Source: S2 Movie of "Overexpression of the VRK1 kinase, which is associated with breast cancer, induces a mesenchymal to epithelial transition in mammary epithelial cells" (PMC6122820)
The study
The authors stably overexpress or deplete VRK1, a mainly nuclear serine/threonine kinase, in cultured human mammary epithelial cells (non-transformed MCF10A and the breast cancer line MDA-MB-231), and test what this does to cell behaviour, including migration, in culture.

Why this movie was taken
It is one of three matching movies of a wound scratch assay, used to examine migration of cells as a sheet. This one shows MCF10A cells transduced with a lentivirus to constitutively express 3XFLAG-tagged VRK1 (3XF-VRK1); the companion movies show empty-vector cells and cells expressing a kinase-dead VRK1 (D177A). A confluent monolayer was scratched with a 200 µl pipette tip, washed and filmed live along the wound edge. It is a single greyscale panel with no fluorescent marker described; the black side bars are not part of the image. Images were taken at 10X every 30 min for 18 h; the file holds more frames than this implies. No clock or scale bar is visible in the frames supplied.

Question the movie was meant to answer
How do the cell sheets on either side of a scratch behave over time when VRK1 is overexpressed?

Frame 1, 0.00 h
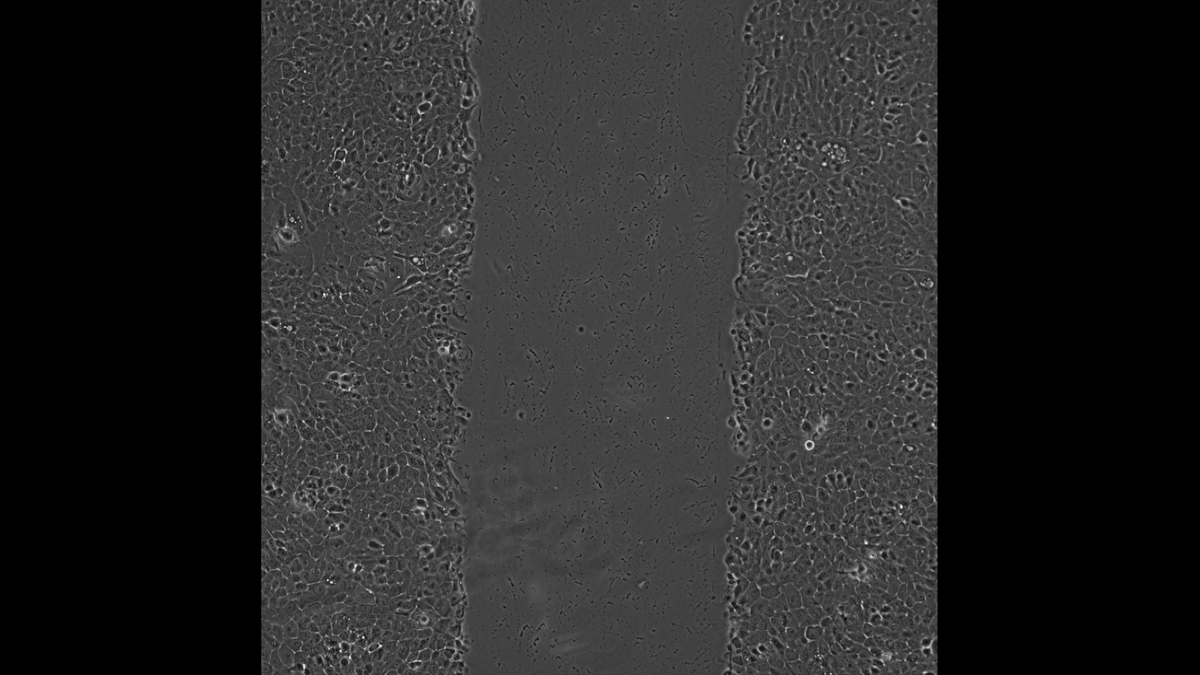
Two sheets of MCF10A mammary epithelial cells face each other across a freshly made wound, and the cells have not yet begun to close it. These non-transformed cells normally tile a surface by holding neighbours through E-cadherin junctions and gripping the substrate through integrins. Behind the wound, they form a confluent mosaic of polygons with phase-bright borders and visible nuclei, so the junctional sheet survived the scratch. At the margins, many cells are compact, dark or rounded and few have spread forward, probably because the tip tore their contacts and they have yet to re-adhere. The gap is cell-free, with small dark flecks that could be remnants of adhesion or matrix left by the removed cells, or marks in the plastic.

In other epithelia, a free edge releases contact inhibition; Rac-driven lamellipodia then extend into the space, and followers are pulled along through their junctions. Division can add cells, but over hours migration usually dominates. The experiment asks how excess VRK1, a mainly nuclear kinase that would probably act on motility indirectly, through gene expression, alters this collective advance. Nothing here reports VRK1 itself, and any effect must be judged against the empty-vector and kinase-dead movies.

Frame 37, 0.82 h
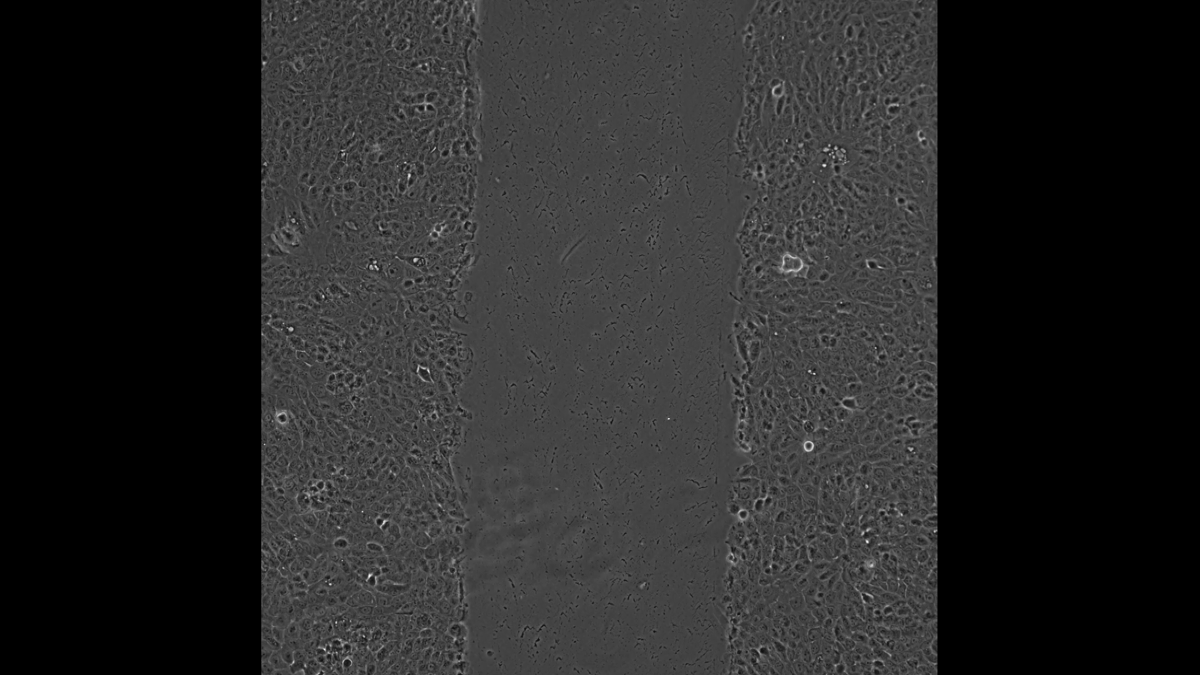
The MCF10A sheets are recovering from the scratch and wash rather than closing the wound: both margins hold almost the same line, while the cells behind them change shape. The bright borders that outlined most polygons fade within the first half hour and stay faint, leaving flatter-looking cells with clearer nuclei. Because phase-bright borders mark steep or slightly retracted cell edges, the cells have probably re-spread and pressed together again after handling. A focus shift could contribute, but the flecks in the gap stay equally sharp. Those earlier bright borders were therefore weaker evidence for intact junctions than the first note implied.

Many edge cells remain compact, without broad lamellipodia. In other epithelia, such a lag covers membrane repair, new adhesion assembly and polarization before traction builds. A few cells within the sheets are newly rounded, perhaps entering mitosis or detaching. The lag alone says nothing specific about VRK1.

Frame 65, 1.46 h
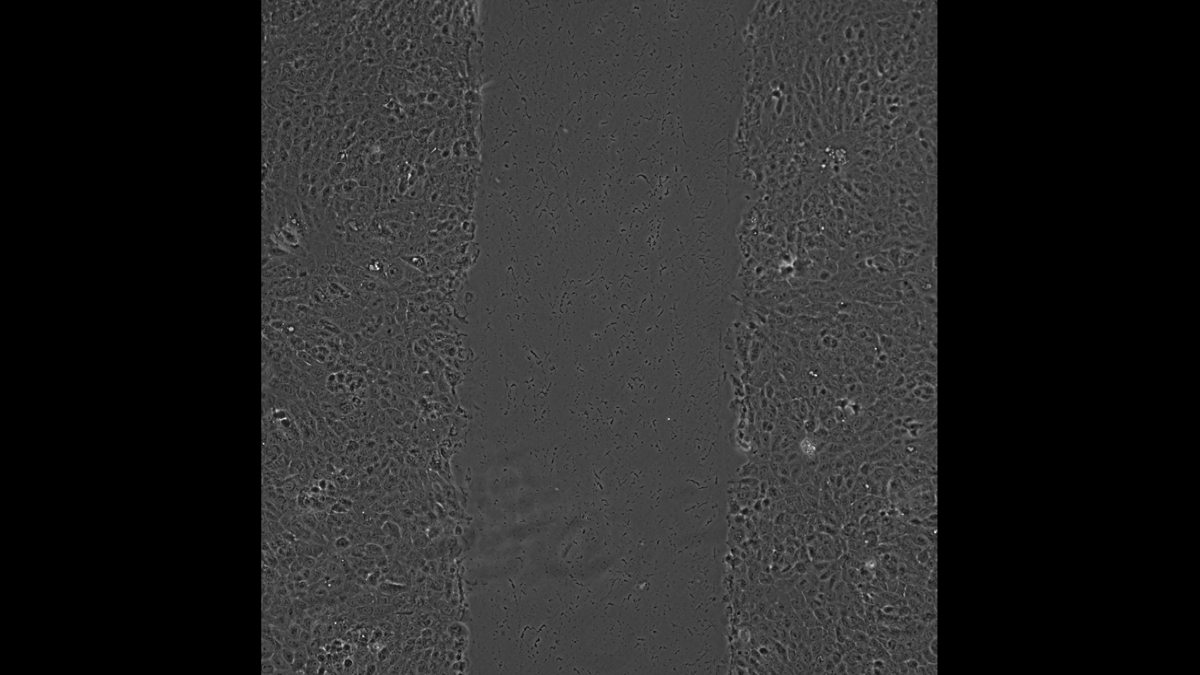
The MCF10A sheets are still in their pre-migratory lag, with both margins on nearly the same line, but individual cells within them are resolving their fates. Behind one margin, a smooth, phase-bright round cell turns into a granular, lobed cluster between successive time points. That is probably apoptotic blebbing and fragmentation, so this rounded cell, at least, was more likely dying than in mitosis. Other bright, rounded cells, including one at the wound edge, lose their halos. They may have re-spread or, in the edge cell's case, floated off; a few now look two-lobed, which could be cytokinesis, but the sampling is too coarse to show a furrow.

A phase-bright, gap-like outline in the opposite sheet has also disappeared, consistent with neighbours spreading to seal it. Broad lamellipodia are still lacking; the only thin streak at a margin is blurred and out of focus, more like drifting debris than a cell process. Scattered cell death does not implicate VRK1, since scratching alone could cause it.

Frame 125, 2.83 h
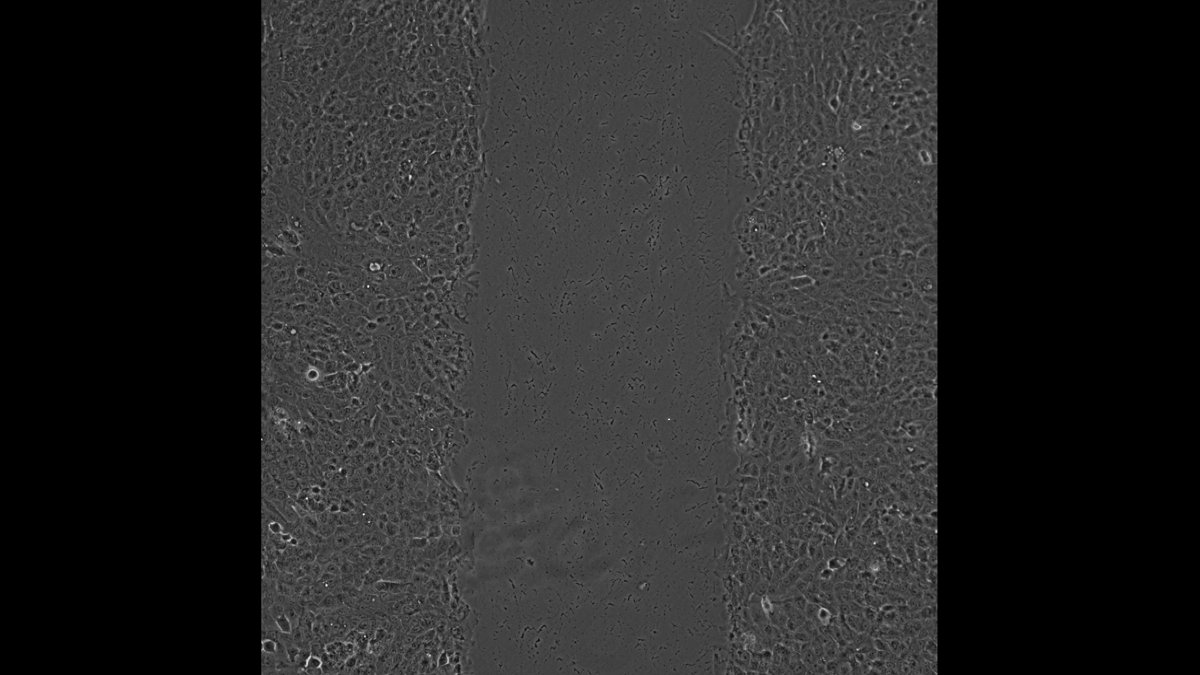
The MCF10A margins are starting to protrude locally, but the sheets have not yet advanced together. At one margin, two thin, low-contrast lamellae have spread about a cell width from the compact edge cells since 1.46 h and are still reshaping; at the opposite margin a drawn-out cell angles forward beside a similar faint edge. Most of the front has moved less than a cell width, and the wound has narrowed by under 2%, so a few edge cells seem to be polarizing before traction recruits their followers. A long, straight streak that crosses from one sheet into the wound is probably a drifting fibre rather than a cell process: similar blurred strands lie over the sheet nearby.

Deeper in the sheets, several cells have newly rounded or gained bright borders, meaning they are retracting or rounding up. Some may be entering mitosis, others dying; no division is resolved. The granular cluster has become smaller and elongated, consistent with apoptotic fragments dispersing or being cleared by neighbours. The view is unchanged from 2.46 h because the same acquisition is still showing, not because cells paused.

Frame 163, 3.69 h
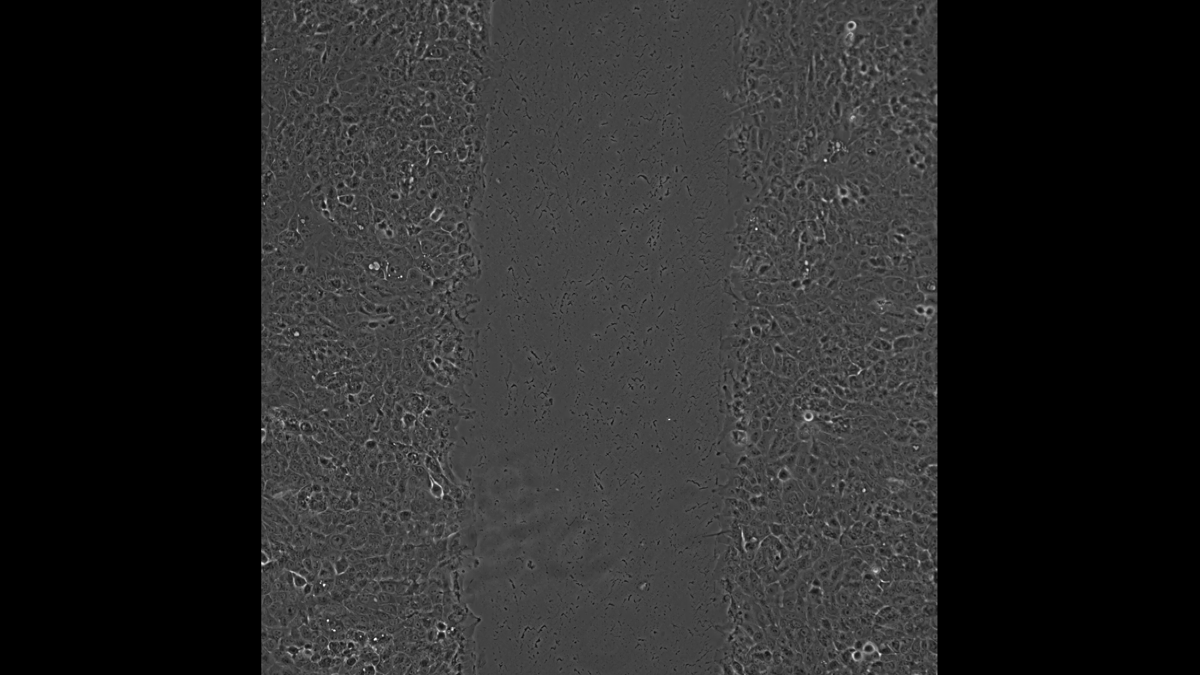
The MCF10A fronts are beginning to creep forward on thin lamellae, while some cells behind them are probably dividing. Faint edges along the upper part of one margin now extend beyond the compact cells, two short, dark-footed stubs have formed low on that margin, and a pointed cell reaches forward on the opposite one, but the gain is still mostly less than a cell width. These are small, flat protrusions that stay close to the cell body, as expected while integrin adhesions are still immature. A straight dark rod that appears across the second margin is probably a settled fibre, since it arrives at full length in one step and keeps its position as cells shift beneath it.

Deeper in one sheet, an elongated, bright-edged cell becomes a two-lobed pair and then two dimmer, flatter neighbours, a sequence best explained by cytokinesis and daughter re-spreading. A bright pair in the other sheet flattens similarly. The furrow falls between acquired images, so both divisions remain inferred. Near that second front, one cell has newly contracted into a bright, tailed body, perhaps losing adhesion or entering mitosis. Proliferation may therefore contribute cells, but so far it has not closed the wound.

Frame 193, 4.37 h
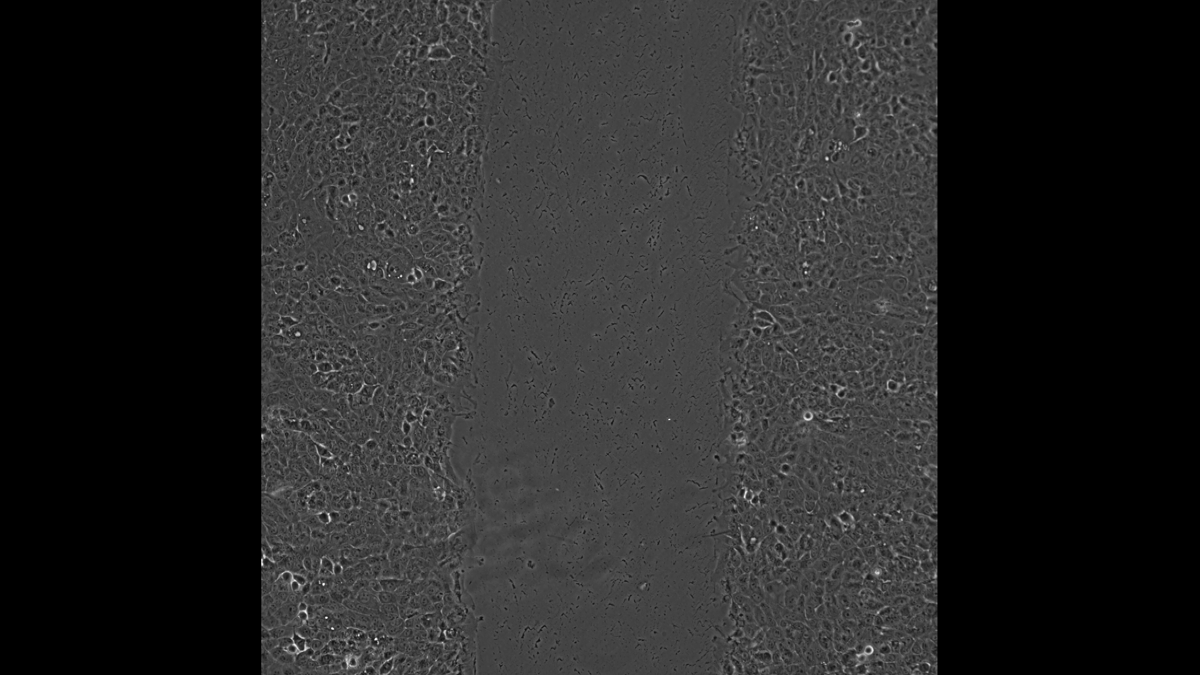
The MCF10A fronts are still testing the wound rather than moving into it: cells reshape along both margins within about one half-hour acquisition step, but neither sheet gains a clear cell width. On one front, two drawn-out cells now angle toward the gap, just ahead of a newly bright-edged, lobed cell. The edge cells may be polarizing and pulling on followers, though that cell could instead be retracting or rounding. On the opposite front, the two low stubs persist and their dark feet reach slightly farther out, so some protrusions are already stable enough to build on.

Cell turnover continues. A large rounded cell at the first margin becomes granular and irregular, probably dying. A bright pair deeper in the sheet flattens away, consistent with daughters re-spreading, while other cells newly round up. The tailed body at the opposite front leaves only bright specks, so it may have fragmented or re-spread. One refractile sphere stays put amid radially aligned neighbours, possibly a cell being extruded.

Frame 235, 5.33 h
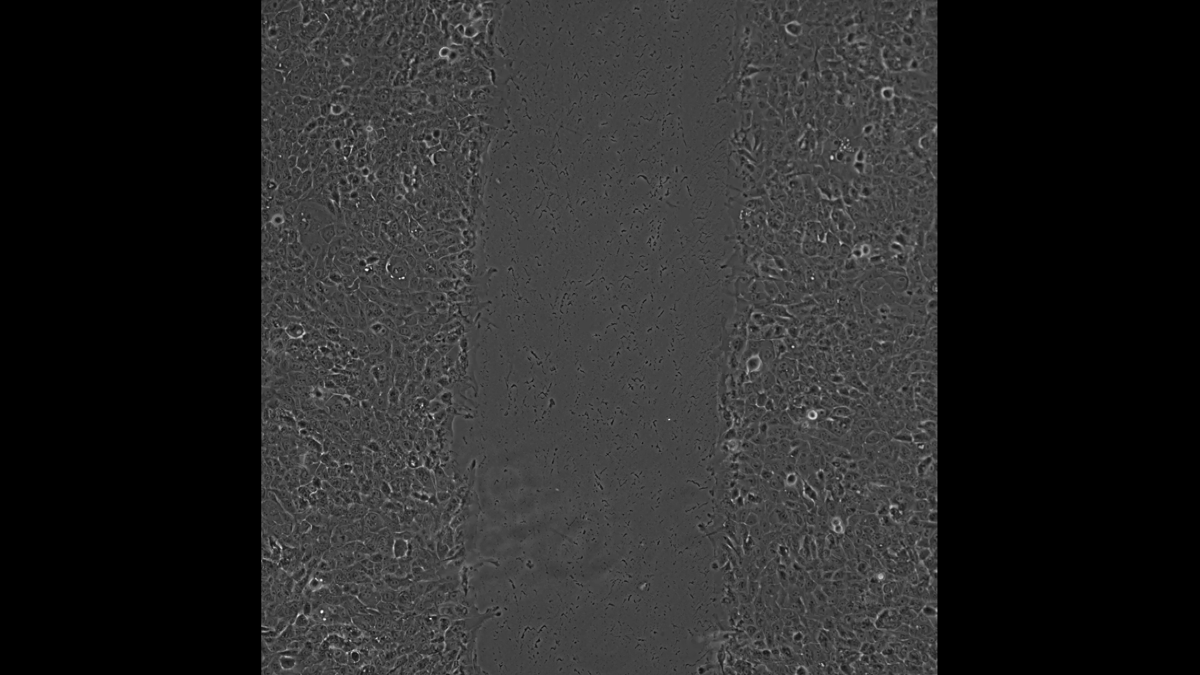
The MCF10A fronts are now holding some of their protrusions, a step toward traction, though neither sheet has advanced as a whole. Low on one margin, the two stubs seen by 4.37 h have lengthened by about a cell width into elongated processes, each with a dark foot and a thin lamella behind it, and they hold through the next acquisition. Steady growth in place suggests integrin adhesions firm enough to resist retraction. Most of the front still gains less than a cell width, so followers are not yet visibly being drawn in.

Several cells behind one margin, a rounded, bright oval cell becomes a two-lobed pair in one step, probably cytokinesis. The lobed cell near the opposite front loses its bright outline, so re-spreading now seems likelier than death, while a nearby cell rounds up. Clusters of bright-edged cells deeper in the sheet flatten, suggesting that rounding here is mostly transient. The refractile sphere barely moves, leaving extrusion unresolved.

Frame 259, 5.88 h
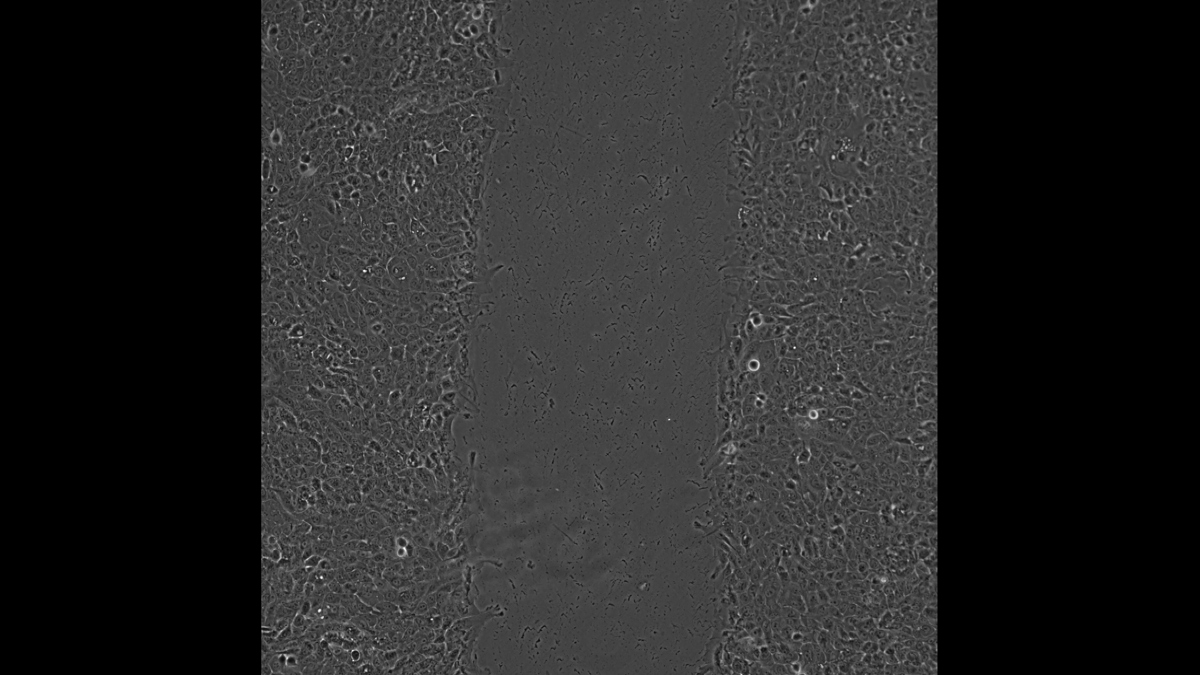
The MCF10A fronts are extending more anchored protrusions while cells behind them divide, but neither sheet has yet moved forward as a unit. On one margin, the two low processes persist through another acquisition and a cell farther along the front fans out into the wound. The opposite front sends out a new slanting extension beside the lobed edge cell. This fits continued adhesion maturation, but it is confined to a few cells, with compact, unspread stretches of edge between them.

Just behind that second front, a bright, tapered cell becomes a smooth sphere in one step, probably disassembling its adhesions for mitosis, although detachment is possible. Deeper in the same sheet, a two-lobed pair flattens away, consistent with daughters re-spreading after the inferred cytokinesis. Across the wound, a box-shaped, bright-edged cell is replaced by a rounded pair, probably another division. The refractile sphere stays bright and in place, too long for an ordinary mitosis, so a dead or extruded cell is likelier.

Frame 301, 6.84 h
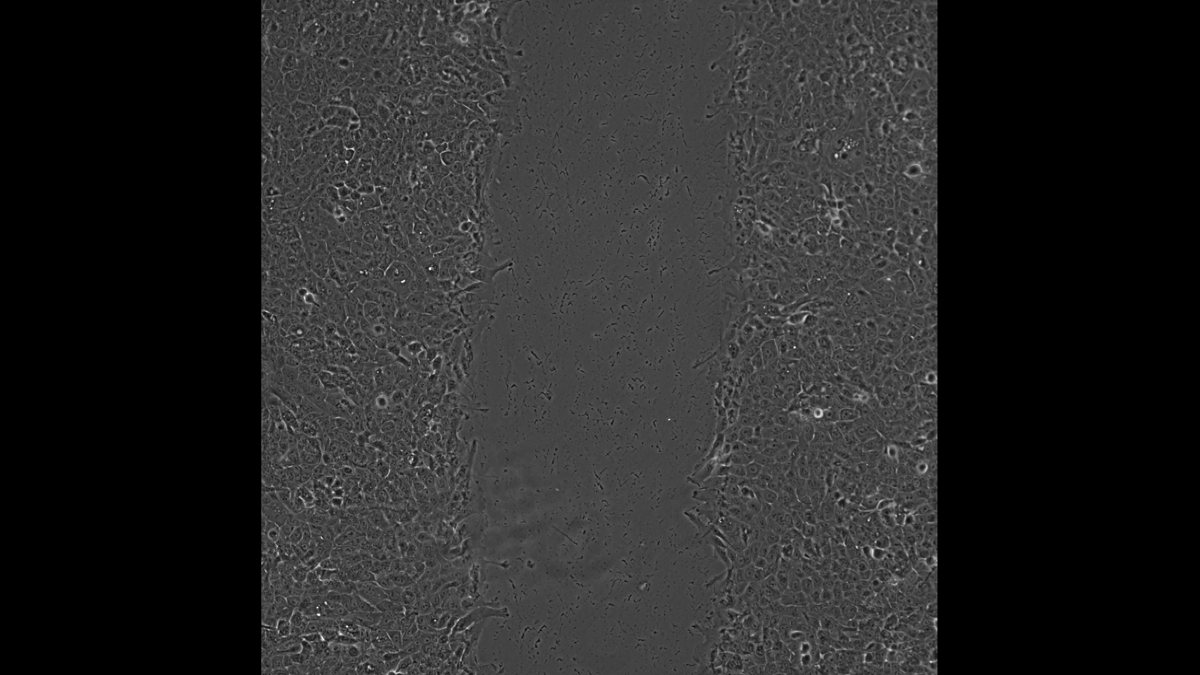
The MCF10A fronts are moving from isolated probing to patchy advance, as several edge cells polarize into the wound in neighbouring groups. On one margin, the persistent low process becomes a broad, elongated cell body, and the upper stretch of that front gains about a cell width. On the opposite front, the lobed group stretches farther forward beside a row of slanted, spindle-shaped cells, while a thin process lengthens over two acquisitions. Cell bodies following their protrusions suggest that the adhesions now bear traction. The compact stretches between them still lag, so followers are not moving uniformly.

The smooth sphere behind that front becomes an elongated, dark-centred, bright-edged body and then flattens within about an hour, favouring mitosis over the detachment considered earlier. Beside the long-lived refractile sphere, a newly rounded cell becomes a two-lobed pair, probably cytokinesis, and the rounded pair across the wound has re-spread. The refractile sphere itself persists, still fitting a dead or extruded cell.

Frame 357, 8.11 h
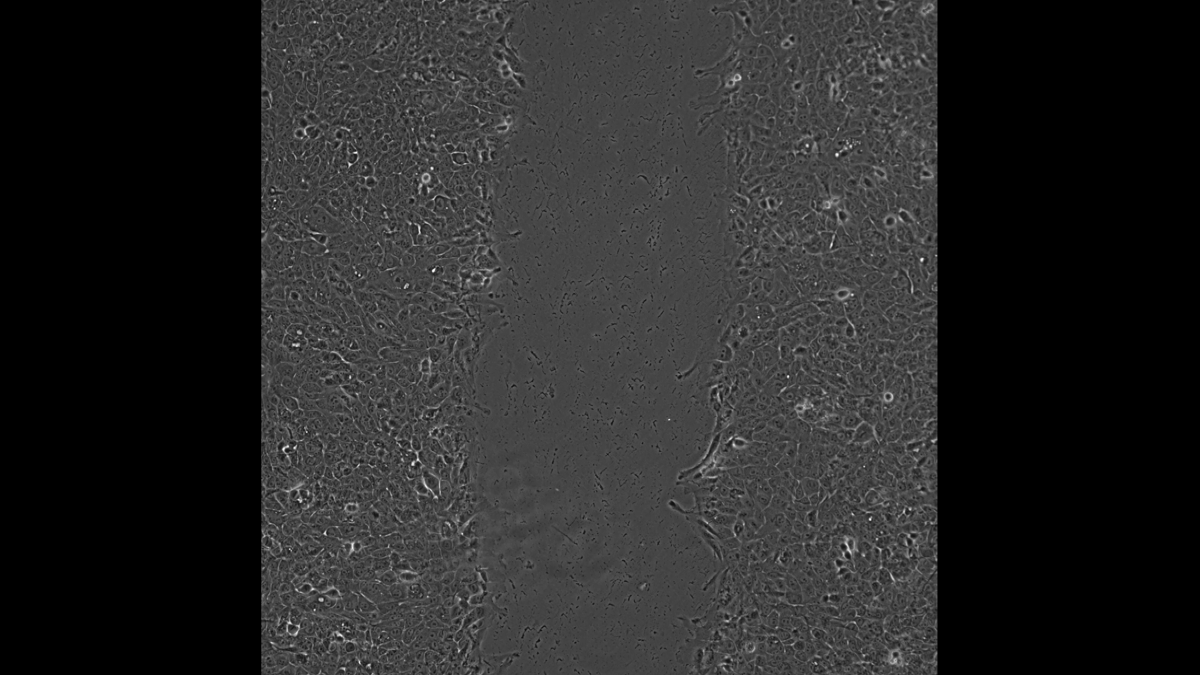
The MCF10A sheets are still advancing in patches, with leading groups now beginning to organize the cells beside and behind them. On the front with the lobed group, cells draw out into a continuous band ending in a pointed tip, while the neighbouring spindle cell reaches farther into the wound. This fits tension shared through cell junctions, although no label shows actomyosin or cadherin. Upper cells on this front also send out several new processes.

Across the wound, the long process withdraws as nearby edge cells become bright-edged, then re-flatten. The broad, low leading cell gives up its extended shape by rounding at 7.20 h, appears as two touching round bodies at 7.70 h and has flattened by 8.11 h, so it probably paused its pull to divide, while an adjacent process stays out in the wound.

Just behind the advancing upper edge, a rounded cell becomes a two-lobed pair, probably cytokinesis; another pair deeper in that sheet re-spreads. The refractile sphere gives way to an irregular bright cluster, supporting a dying cell, though detachment remains possible.

